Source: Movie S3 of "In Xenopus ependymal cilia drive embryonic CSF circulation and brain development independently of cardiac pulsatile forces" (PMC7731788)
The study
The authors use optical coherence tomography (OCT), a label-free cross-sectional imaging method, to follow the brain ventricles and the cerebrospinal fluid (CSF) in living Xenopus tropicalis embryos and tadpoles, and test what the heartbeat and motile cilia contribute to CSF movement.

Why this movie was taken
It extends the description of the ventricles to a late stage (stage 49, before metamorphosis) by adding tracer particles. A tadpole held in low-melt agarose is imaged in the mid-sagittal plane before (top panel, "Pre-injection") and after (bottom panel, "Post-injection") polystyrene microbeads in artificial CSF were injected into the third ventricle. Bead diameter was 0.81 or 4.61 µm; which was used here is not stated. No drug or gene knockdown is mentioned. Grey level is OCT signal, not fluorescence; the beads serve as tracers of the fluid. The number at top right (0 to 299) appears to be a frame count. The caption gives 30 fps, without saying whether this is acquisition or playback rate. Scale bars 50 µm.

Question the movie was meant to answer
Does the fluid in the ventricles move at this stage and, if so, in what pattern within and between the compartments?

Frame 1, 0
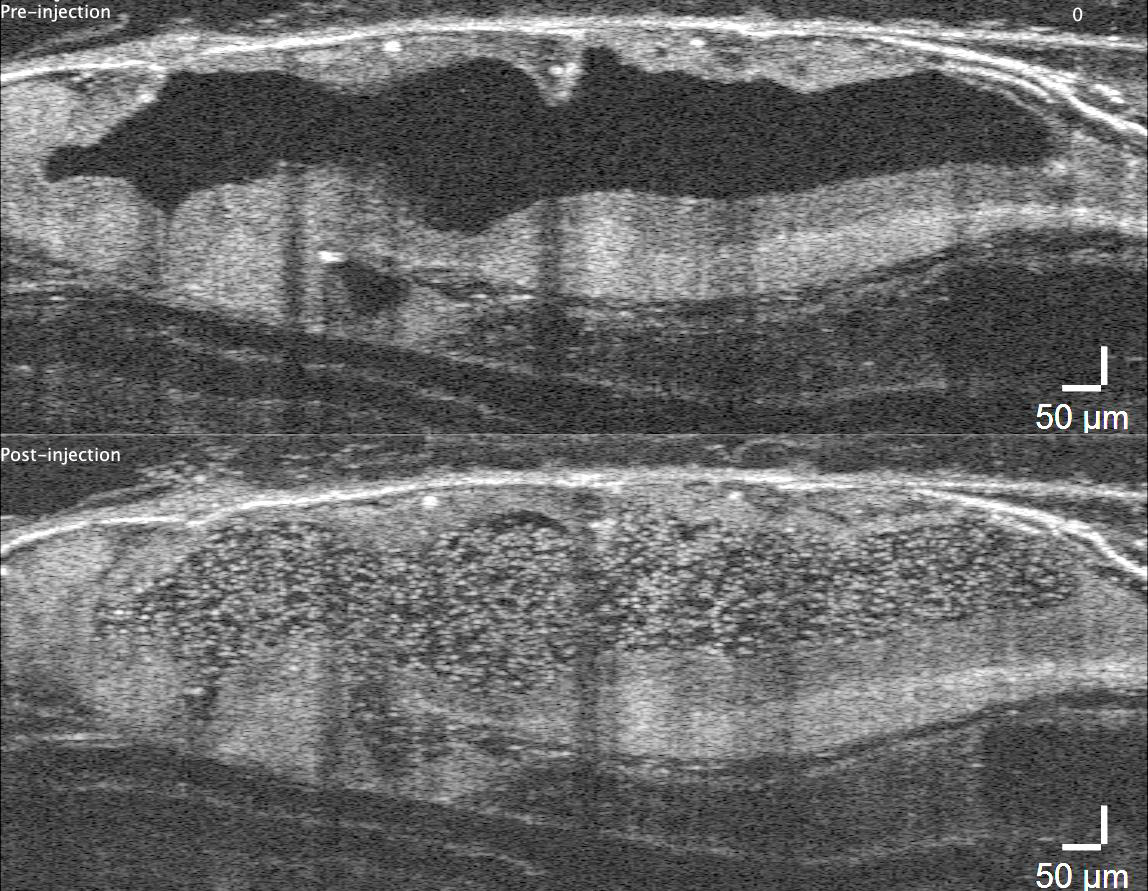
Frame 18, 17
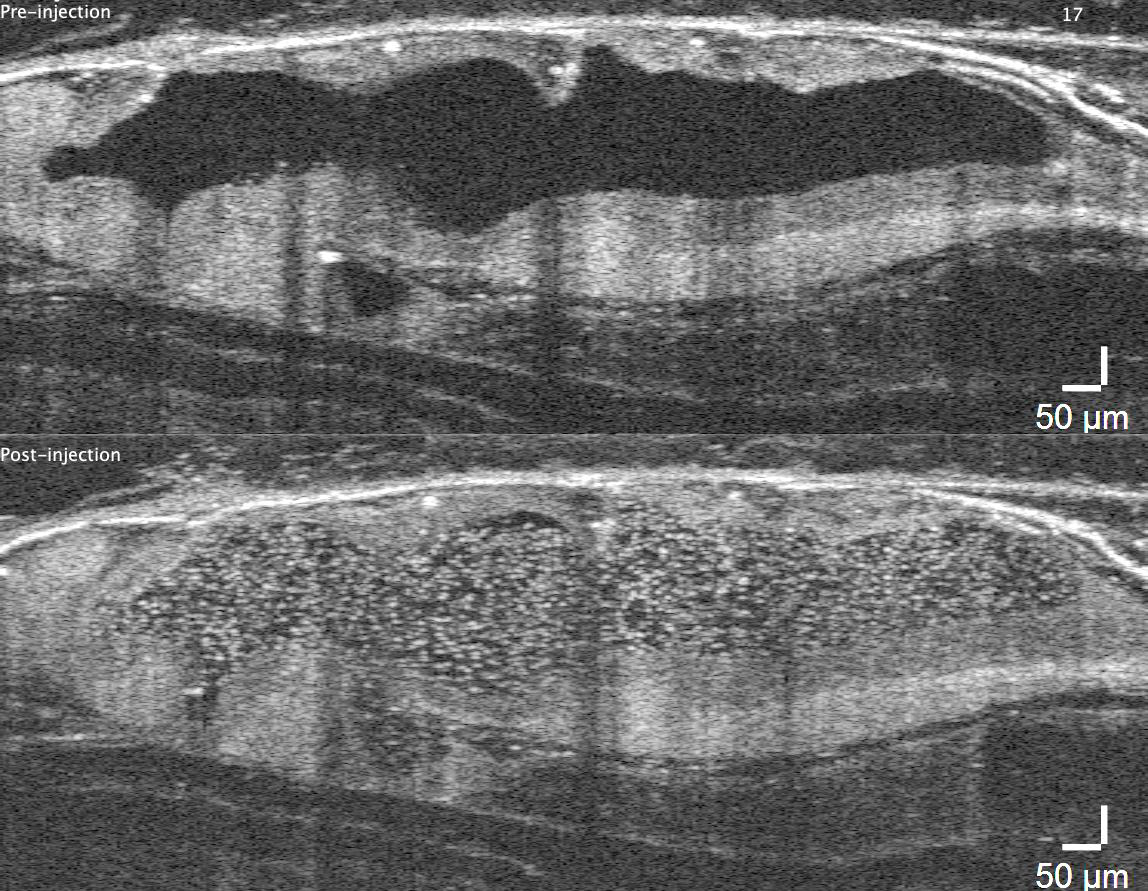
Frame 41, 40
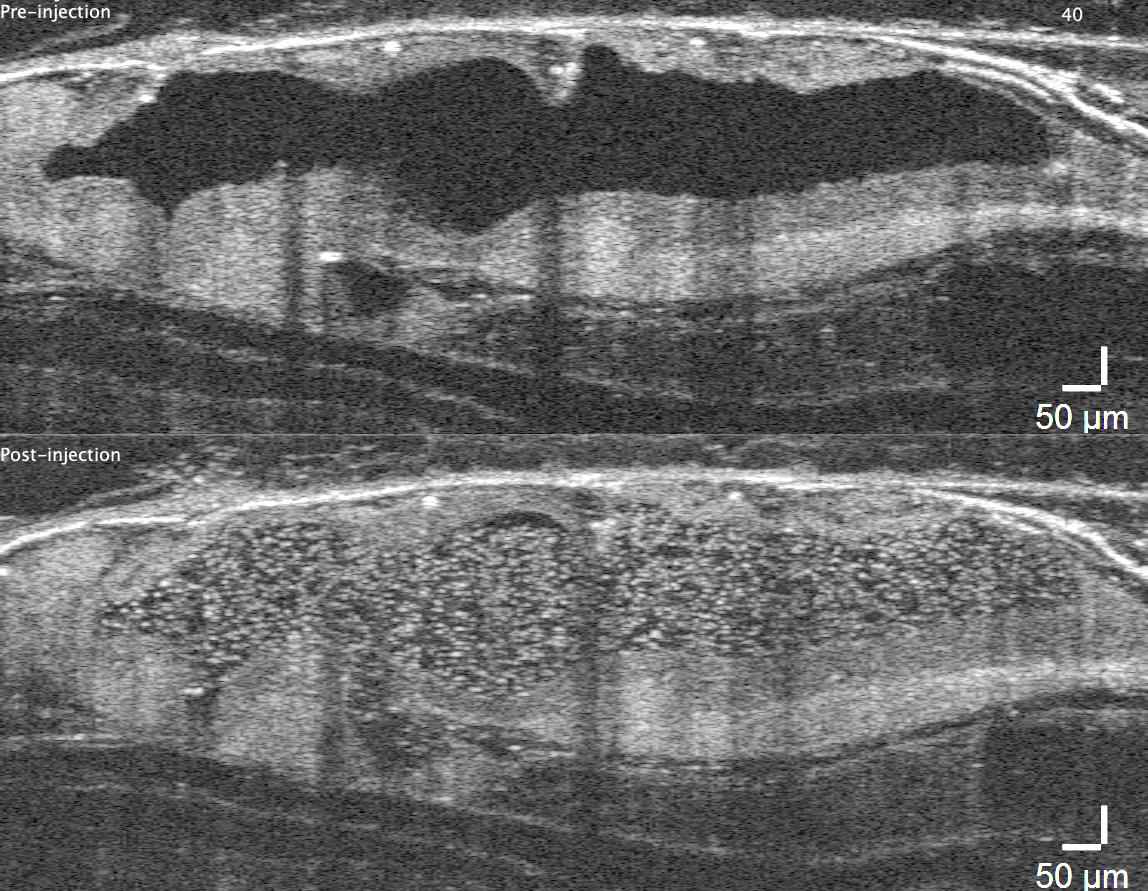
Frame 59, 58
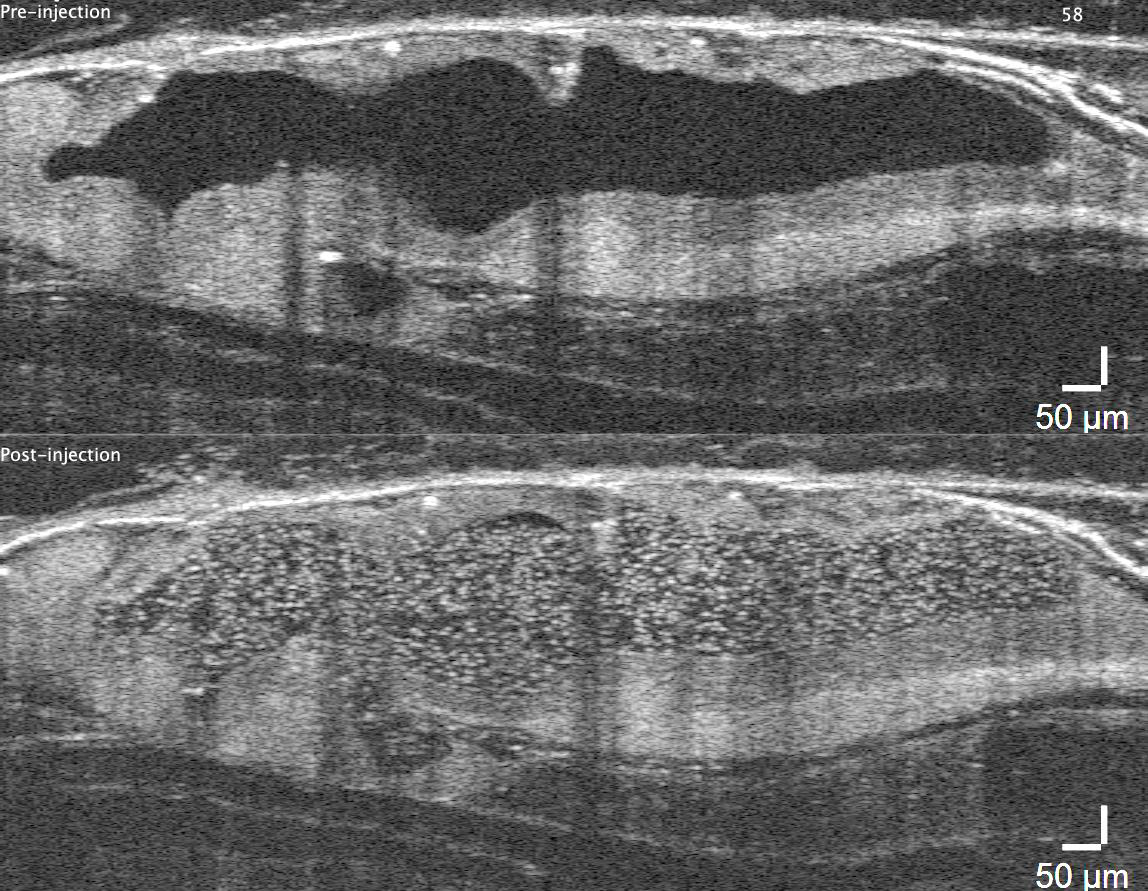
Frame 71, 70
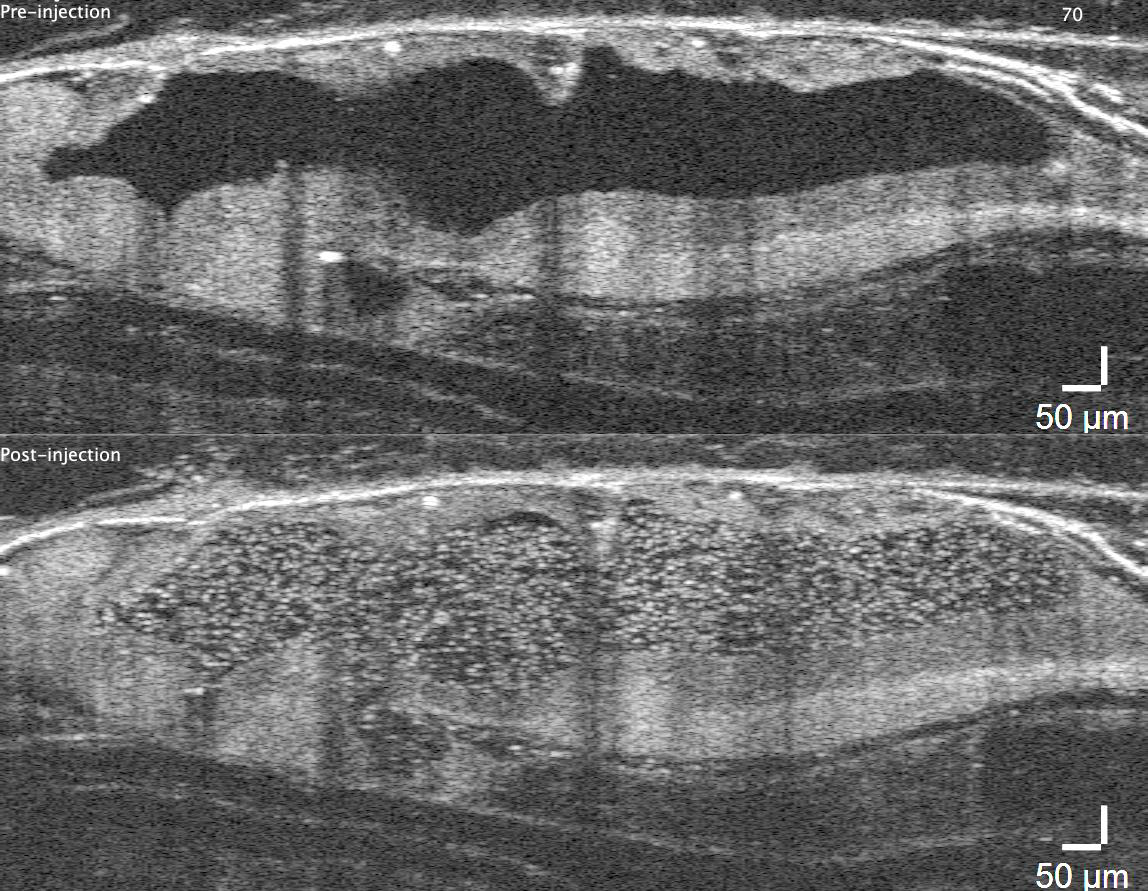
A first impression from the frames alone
A lasting bead-free pocket where stirring may lose to settling. Injected beads fill every chamber, but the cap of the midbrain dome stays almost empty throughout, above beads that creep at about 0.3 µm per frame (notes). The same dome is open dark lumen before injection, so it is unlikely to be solid tissue. Stokes' law for polystyrene in water gives sinking of roughly 0.6 µm/s for a 4.61 µm bead and about 0.02 µm/s for a 0.81 µm bead. Large beads could therefore empty an unstirred roof pocket within a minute, and small beads could not. With small beads, the pocket would have to be fluid that the injected suspension never entered, or fluid replaced by local secretion. Either reading marks a place where the ependyma drives little flow and where secreted signals could linger.

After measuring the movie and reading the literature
Bead-free cap in the tadpole midbrain's slow roof
In about two living tadpoles, a thin cap under the midbrain roof stayed free of injected tracer beads; it lies in a poorly stirred corner and is probably not made by beads sinking, and it held beads in all six recordings made after a second injection.

No movie varies bead size, tadpole orientation, dye or delay after injection, so the cause of the bead-free cap is inferred. What is seen is as follows.

After beads fill the ventricles of a stage 49 tadpole, a crescent under the midbrain roof stays empty: about 75 µm long, up to 14 µm thick, with the brightness and flicker of bead-free fluid. Only 0.7% of its pixels reach bead brightness, against 71% in the bulk. It lasts the whole 10 s recording. The pre-injection outline shows it lies inside the original lumen, so it is not a blister. The pocket appears in 4 of 4 pre-drug clips, but these are three recordings of about two tadpoles.

The idea that beads sank out of the dome is disfavoured. In the drug movies, at 5 and 20 minutes after cilia were slowed, 4 of 4 panels have beads in the dome, where 4.61 µm beads should have sunk several lumen depths. Mean drift over 90 frames is about zero, though one of four values is downward. Bead density points to the 0.81 µm beads (a check with; inference). The test is imperfect: flow in the bulk was slowed, not stopped, and scatter-based bead sizing was inconsistent.

The idea of a poorly stirred corner is supported. Speed rises 15- to 25-fold from the void to the floor (two columns, S3). In 6 of 6 post-drug panels beads in the dome are near-stationary, including 2 of 2 at 180 minutes, when the main vortex is turning again. The simplest account is native fluid that the first injection did not displace and the second did. That flushing step is confounded with the drug and with any change of imaging plane.

Small beads should diffuse into so thin a pocket in minutes, and I found no stated delay before imaging. A late recording would call for local secretion or a soft gel; an early one needs nothing further. In one of two recovered panels the dome was slightly poorer in beads than the bulk (0.059 against 0.078), so partial return is not excluded. Sparse roof cilia are not shown: the authors report dense monociliated cells on midbrain surfaces.

The slow corner is already known: PMC6470164, by the same method, records the slowest flow in the dorsal midbrain ventricle. The source paper displays the pocket in Fig. 3d without mentioning it in the passages I read. What is left as new is small: in about two tadpoles, weak stirring coincides with a tracer-free pocket, a caution for bead-based flow maps.

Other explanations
1. Settling of large beads (about 5%). The decisive tests (known bead size, inverted animal) cannot be run. Indirect tests:
Against:
- At 5 and 20 min after cilia were slowed, 4 of 4 panels keep beads in the near-still dome; 4.61 µm beads would sink about 700 µm in 20 min, some three lumen depths.
- Over 90 frames dome beads moved -0.1, +0.2, -0.3, -0.1 px vertically (+ is down), where about +0.5 is expected.
- Bead density 0.0048/µm² (S3) exceeds the at most 0.0009/µm² of undiluted large beads in a 10 µm slice (my calculation), pointing to 0.81 µm beads.
For, or weakening these tests:
- Arrest was incomplete: bulk correlation at 5-20 min is only 0.60-0.76 and streaks remain, so residual stirring could hold beads up. The even 4th-ventricle profiles at 5 and 20 min (4 of 4 not bottom-heavy) are weak evidence.
- One of 4 drift values is downward. S10 at 180 min has fewer beads in the top quarter (0.166 against 0.212-0.229).
- Bead-scatter sizing is inconclusive: D 0.65 in S3 (6 tracks), 1.4 in S5 (shear), 0.18 in stage 30.
- The same bead size in all movies is assumed.

2. Renewed bead-free fluid or soft roof gel (about 15%). For: would explain persistence if imaging was late. Against: beads are in the dome in 6 of 6 later panels; S10 at 180 min is only slightly poorer than bulk.

3. Cilia-driven exclusion at the roof (about 8%). For: the void is gone in 4 of 4 slowed panels. Against: no clear return in 2 of 2 recovered panels; slow beads beside it in S5.

4. OCT artefact: shadow, bubble, flap or plane shift (about 7%). Against: no bubble-like bright interface, beads visible below, seen in about two animals. A plane shift could still explain its absence after the drug.

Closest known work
Nearest: PMC6470164 (same OCT approach, stage 45; opened): "We recorded the slowest flow within the dorsal aspect of the midbrain ventricle." Same place, same low flow. It used native particles; no bead-free pocket in the passages read. What is left as new: a tracer-free pocket at that spot at stage 49 in about two tadpoles, and near-stationary beads there once they enter.
PMC12344991 (zebrafish transport model; opened): large particles are compartmentalised by cilia-driven flow. Same principle; there the dorsal cilia of the middle ventricle drive the strongest flow.
PMC3848805 (X. laevis ciliation and bead flow; opened in passages): material on subcommissural-organ cilia and Reissner's fibre in the midbrain lumen, relevant to the gel rival; no bead-free dome in the passages returned.
PMC3350447 (Qdot CSF flow in X. laevis; opened in passages): no bead-free dome in the passages returned.
PMC7731788: source paper, opened.

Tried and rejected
Settling was tested indirectly with the cilia-slowing movies, bead profile, drift and density: disfavoured, not formally excluded, because arrest was incomplete and bead size is unstated. A flap or blister was rejected by registration to the pre-injection lumen. Brownian sizing gave inconsistent values: S3 0.65, S5 1.4, stage 30 0.18 µm²/s. Void thickness over 10 s in S3 (9.1 to 12.5 to 9.3 px) is too short to test diffusion. Block matching near the 4th-ventricle roof had low correlation (0.12-0.36) and was not used; one S5 point at the void edge (x=440, y=90) gave a fast value, 1.8 px/frame at r 0.41, against the slow reading, and is also unreliable. The independence check reduced four sightings to about two animals. One drift script failed and was rerun.

